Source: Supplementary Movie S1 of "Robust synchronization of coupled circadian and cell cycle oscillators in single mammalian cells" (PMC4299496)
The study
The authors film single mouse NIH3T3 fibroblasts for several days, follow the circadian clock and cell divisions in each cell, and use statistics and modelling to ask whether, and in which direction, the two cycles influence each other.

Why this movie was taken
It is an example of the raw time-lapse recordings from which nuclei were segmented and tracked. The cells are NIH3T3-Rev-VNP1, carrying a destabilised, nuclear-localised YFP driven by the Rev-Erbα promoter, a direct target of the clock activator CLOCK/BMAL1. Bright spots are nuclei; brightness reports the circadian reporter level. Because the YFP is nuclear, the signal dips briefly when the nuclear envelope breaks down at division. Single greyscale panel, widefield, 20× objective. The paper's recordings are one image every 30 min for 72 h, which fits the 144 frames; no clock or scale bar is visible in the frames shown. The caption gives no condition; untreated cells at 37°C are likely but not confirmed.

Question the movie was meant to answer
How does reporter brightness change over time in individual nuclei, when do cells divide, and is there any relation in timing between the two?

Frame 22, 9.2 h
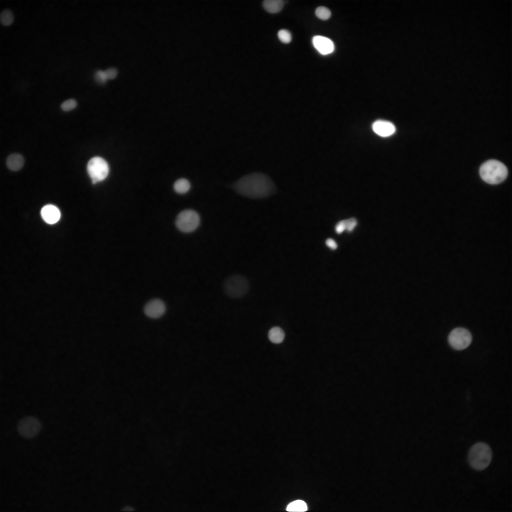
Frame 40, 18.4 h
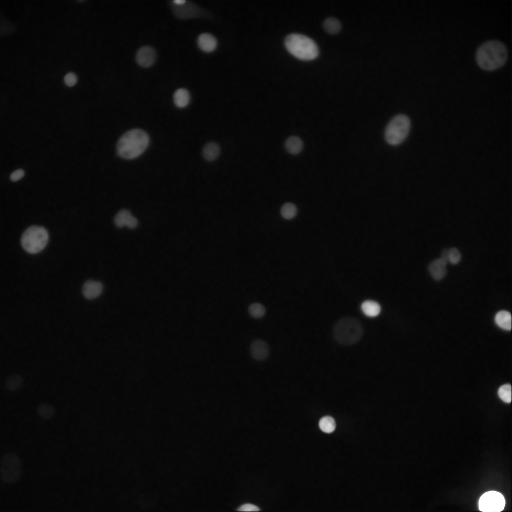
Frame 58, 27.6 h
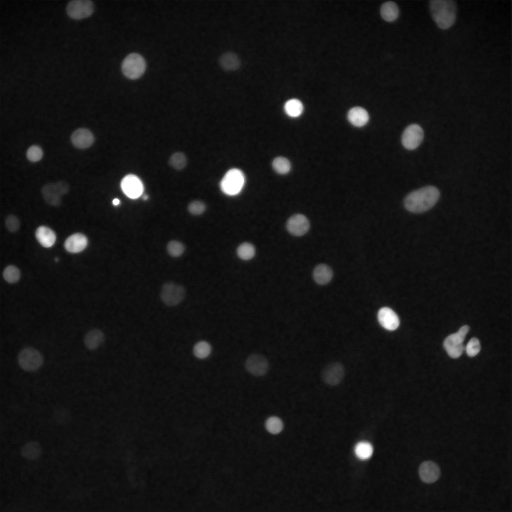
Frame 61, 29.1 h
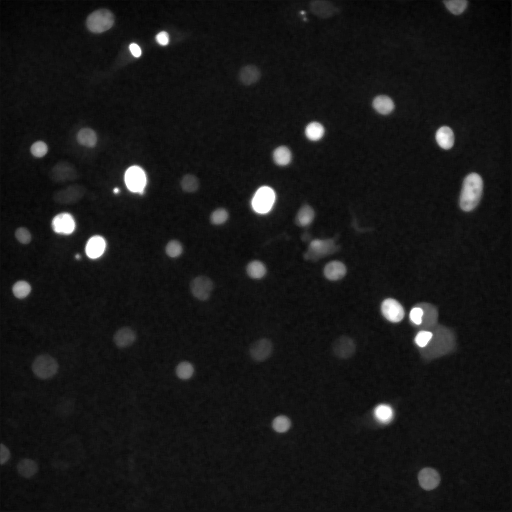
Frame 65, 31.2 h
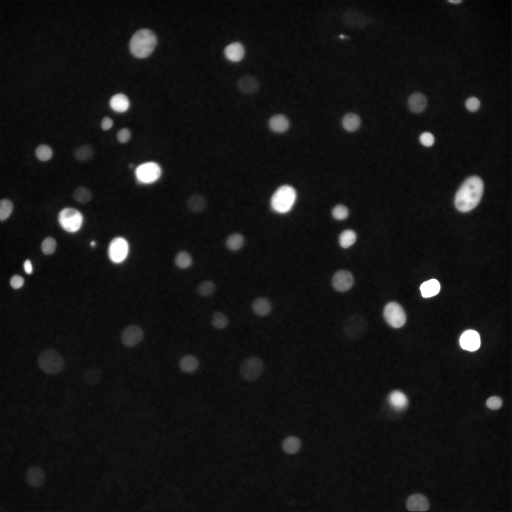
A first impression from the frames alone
Many of the best traced 'families' appear to be one clone with a steady division rhythm. Following positions back, the sisters born at 24 h and the left-hand pair born at 25.5 h appear to be first cousins. Their mothers look like the two daughters of the founder dividing near 6 h. Division times then fall at about 6-8, 24-25.5, 40.4-43.9 and 57.7-62.3 h, so the clone keeps roughly 17-18 h between generations while its spread grows slowly. Reporter highs near 30 and 48-50 h come from the same clone. This weakens my earlier use of these families as repeated evidence for a division-to-peak lag, since they are related rather than independent. It also offers a direct measure of how fast cell cycle and clock phase disperse by generation.

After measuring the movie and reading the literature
One founder cell produced several supposedly separate families
Tracking shows that cell families which looked separate descend from one bright founder: its 2 daughters and 4 granddaughters divide close together, but among its 8 great-granddaughters only 6 stay together, one lags by about 7 hours and one has not divided when filming ends.

The genealogy is right; the rhythm built on it is not.

Seen: the saturated upper-left founder divides at about 6 h, and its 2 daughters divide at 23.8 and 25.3 h. The two 'families' used by the first reader as separate examples are first cousins. The 4 granddaughters divide at 40.6-43.7 h. All 8 great-granddaughters were followed: 6 divide at 60.5-62.6 h, one at 69.5 h, and one not by 71.5 h. The quoted 57.7 h division belongs to another family. Mean intervals are 18.7, 17.9, then 20.6 h, the last biased low by the censored cell. Spread jumps rather than growing slowly.

Is the closeness due to ancestry? The strictest test says not proven: with all 8 cells, spread is not significantly below random non-clone draws (SD P=0.15). Measures that discount the two outliers give P below 0.001, but one was chosen after looking. The 4 granddaughters give P from 0.007 to 0.046 depending on the window. Sisters (3.4 h apart) are no closer than first cousins (2.4 h), because the two late cells each have a punctual sister. In favour, a second bright founder dividing in the same field at about 7-8 h leaves one daughter undivided for 29 h and another for at least 20 h, so a simple field-wide wave is unlikely. Shared ancestry is the better explanation for two generations. Its mechanism is untested.

Reporter timing cannot be read safely here. Nuclei, background and noise brighten together. The apparent high near 30 h is heavily clipped and moves or disappears with correction. The high near 48 h occurs in all 8 cells, about 5-6 h after birth, compatible with the paper's 5 h lag, but clipping and the correction make its tightness unreliable.

The warning about independence holds for this movie: these families are one sampling unit. The paper states that it did not use lineage and started a new independent trace at each division. Figures 1-3 and S3 show no families. Whether pooling relatives changes any of its P values was not tested; this one clone gives no reason to doubt a lag found in thousands of traces.

Dispersion by generation cannot be measured from one clone with a censored end. It has been measured elsewhere: NIH3T3 trees give sister 0.59 and cousin 0.22, with related results in neuroblastoma and colon cancer. This is an ordinary example of a known effect, useful as a correction. Damaged mitosis may explain the late cells (blebs, micronucleus, a three-way division), as inference only.

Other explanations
(a) Shared environment or a field-wide division wave explains the co-timing: about 20%. For: 5 non-clone divisions fall in f82-91 and 8 in f121-127, and the all-8 test does not exclude it (P=0.15). Against: non-clone divisions are spread over f61-101, and the second founder's two daughters skip the clone's 24 h divisions. Local contact effects were not tested.
(b) Tracking error joins different founders: about 3%. Against: isolated, very bright nuclei, near-continuous views at each division, an inherited micronucleus as a tag, and small track steps.
(c) Display rescaling makes the reporter highs: true for much of the raw brightness near 28-31 h and after f103. It cannot move divisions, and it does not remove the rise of all 8 cells before f100.
(d) A steady 17-18 h clonal rhythm with slowly growing spread: not supported; it keeps 6 of 8 in the third generation, at longer intervals.

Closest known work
PMC9822260 (opened), nearest: interdivision correlations in lineage trees including NIH3T3 (data of Mura 2019): mean 20.4 h, mother-daughter 0.39, grandmother -0.01, sister 0.59, cousin 0.22. Same cell line, same question, far better powered. My clone does not reproduce the sister-over-cousin ordering (7 sister pairs).
PMC7018508 (opened): neuroblastoma and mouse ES trees, correlations to second cousins, with spatial, drift and censoring controls.
PMC6299096 (opened): colon cancer cells, sister 0.73, cousin 0.34, mother-daughter about 0; circadian model.
PMC12002663 (not opened; abstract): simulated clock-cell-cycle networks give lineage correlations.
PMC4299496 (source, opened): about 5 h lag; lineage not used.
Left as new: only that one tree can be read out of this movie, and that its families are one sampling unit.

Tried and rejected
Automatic linking fragmented (722 tracks, 7 divisions found) and was replaced by seeded following with visual checks. A looser detector gave 66 candidates including blebs and debris, hand-pruned; it is poor before f48. Non-clone sister tracks that merged, swapped or left the frame (#4, #6, #7, #8, #10, #11) were not used as sister pairs, and the fate of #14 sisters was left out as a possible swap with B2b. Following the second founder's lower daughter beyond f77 was rejected: my waypoint at f78 jumped 90 px to another nucleus. The P values for 6 of 8 were chosen after seeing the data; the all-8 SD test gave P=0.15. Peak SD across the eight cells (0.8 h) was withdrawn as evidence of clock alignment. No variance partition: one clone, censored end. Spatial neighbours were not tested.

